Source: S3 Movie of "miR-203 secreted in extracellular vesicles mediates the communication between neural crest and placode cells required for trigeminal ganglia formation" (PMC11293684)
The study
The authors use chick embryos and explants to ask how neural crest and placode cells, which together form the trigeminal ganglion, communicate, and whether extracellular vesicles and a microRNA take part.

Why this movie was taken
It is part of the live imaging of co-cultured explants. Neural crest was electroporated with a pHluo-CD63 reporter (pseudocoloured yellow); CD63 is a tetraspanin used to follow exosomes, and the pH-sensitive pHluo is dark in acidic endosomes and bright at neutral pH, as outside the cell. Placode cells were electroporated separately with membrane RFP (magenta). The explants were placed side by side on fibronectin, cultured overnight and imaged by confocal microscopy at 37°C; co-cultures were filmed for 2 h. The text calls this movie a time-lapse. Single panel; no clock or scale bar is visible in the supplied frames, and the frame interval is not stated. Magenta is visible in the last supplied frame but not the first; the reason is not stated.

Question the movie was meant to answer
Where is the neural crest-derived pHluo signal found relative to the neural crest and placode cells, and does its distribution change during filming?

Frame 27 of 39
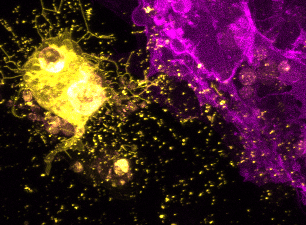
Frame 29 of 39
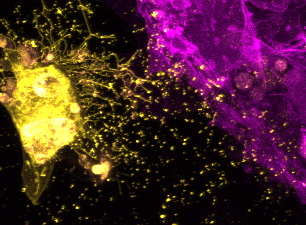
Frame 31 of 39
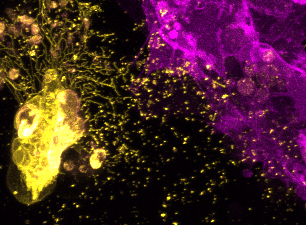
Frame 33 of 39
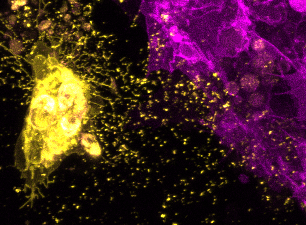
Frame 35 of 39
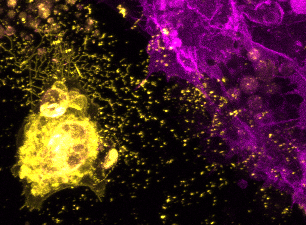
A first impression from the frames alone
Some crest CD63 puncta move in and out with the placode margin while close neighbours stay fixed. Seen: as the lamella withdraws (33 to 35), a group near the sheet edge shifts inward. As it spreads again (36 to 39), the group moves outward, while puncta farther out stay still. The summary counts 10 of 10 inward and 11 of 13 outward, against 0 of 10 and 0 of 12 for the outer puncta. Inference: two populations overlap the placode, one stuck to fibronectin and one coupled to placode cells by receptors, membrane traction or uptake. Moving both ways suggests a surface or cortical link rather than one-way endocytic transport. Reversible mechanical engagement before uptake would be a distinct step in crest-to-placode transfer.

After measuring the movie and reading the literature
Some vesicle spots move while neighbours stay put
At one placode edge some glowing vesicle spots shift in and out together while neighbours stay fixed to the dish, and a depth scan suggests, without proving it spot by spot, that many of the moving ones ride with a cell raised above the dish.

Neural crest cells leave CD63-positive puncta on the fibronectin, and placode cells spread over them. The first reader saw some puncta beside the placode move in and out while close neighbours stayed. That is confirmed in this one field. The film is 13 time points shown in three colour versions. After drift removal, 81-98% of puncta on bare substrate stay within 1 px per step, against 22-43% at the placode edge. In tracks, 6 of 6 movers go inward beside 10 fixed, and 8 of 8 come outward beside 12 fixed. Fixed puncta do not move as the sheet uncovers or covers them. The in-and-out is not clean: one step is mixed, and the largest advance of the margin brings no lateral movement.

What carries the movers is less certain. The direct test, finding the depth of each S3 mover in the paper's z-stack, was not decisive: 13 of 23, 17 of 18 and 15 of 28 matched high slices at t1, t2 and t3, where random placement gives 61-72%. The population evidence is better. In the stack, 52 of 55 high puncta at the edge do not persist in the film, and all 4 long-lived ones are low, as are the deposits on bare substrate (0 of 57 high). A rounded, weakly RFP-outlined cell body sits at those high slices with puncta in and around it. The favoured reading is therefore two layers in projection, with a raised cell carrying many of the movers. Against it, 14 of 25 low puncta also fail to persist, so movers at the thin lamella remain possible.

The proposed mechanism, a reversible surface link before uptake, is untested. A vesicle inside a shifting cell would reverse too. Bright pHluo argues against acidic compartments, but the authors tell reviewers that uptake need not acidify. The carrier may even be a dim crest cell.

In S5, 20 of 71 puncta over RFP stay fixed, against 0-1 in shifted controls; reversal was not tested there. The paper reports deposits, capture and cytoplasmic puncta, and counts Tuj1+ cells with puncta in sections; no motion of this kind was found. In HT1080 cells deposits are known to stay put as cells pass and to be engulfed. What is left is a new case of that: a chick crest-placode edge where one group shifts both ways. Overlap with RFP in a projection does not show which vesicles a cell carries.

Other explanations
1. Surface or cortical tether at the thin lamella before uptake (the reader's reading). For: reversal; vertical motion follows the margin (rho 0.65-0.88); 14 of 25 low puncta are not persistent; bright pHluo fits neutral pH. Against: 52 of 55 high puncta are non-persistent, so lamella puncta are at most part of the group; no lateral motion at the largest margin advance. Reversal does not separate surface from inside, since an endosome in a shifting cell also reverses. About 25%. Needs a surface quencher or pH-insensitive tag, not available here.
2. The carrier is a dim crest cell with its own CD63: yellow/magenta haze 1.1 (13.2/11.7) against 0.35 in bright placode (11.7/33.5), uncorrected for bleed-through. About 20%, may overlap with the main explanation; would remove the transfer meaning.
3. Stage drift or spliced frames: excluded.
4. Crowding and focus: explain part of the unmatched puncta, not the shared shift above chance. Under 5% as the whole explanation.

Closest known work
Nearest: PMC7190671 (passages read), Sung 2020, HT1080 with pHluo-CD63. Same: deposits mostly stay stationary as cells move over them; filopodia touch and engulf deposits (58 uptake events, median 6 min), then acidification. Left as new: the split beside a chick placode, and a group that shifts in and then out while still bright.
PMC9270958 (passages read): chick cranial crest leaves CD63-pHluorin deposits, and nearby crest cells take up a migrasome; no placode recipient in the passages read.
PMC11293684 (source, passages read): deposits and uptake, no motion.
PMC13054211 and PMC10055076: abstracts only.

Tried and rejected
Depth of individual movers by patch matching: not above random placement at t1 and t3, above it only at t2. S4-to-t1 shift vote for high puncta: weak (0.20 against 0.13). Hand-picked high patches: two match well (NCC 0.83-0.85), others 0.45-0.66, two with shifts of 8-13 px. Whole-region correlation of S4 high slices with t1: 0.34. Large-region phase correlation: false 25 px jumps. Centroid of non-persistent puncta: membership changes. Bright-sheet and right-strip zones do not copy the mover zone.

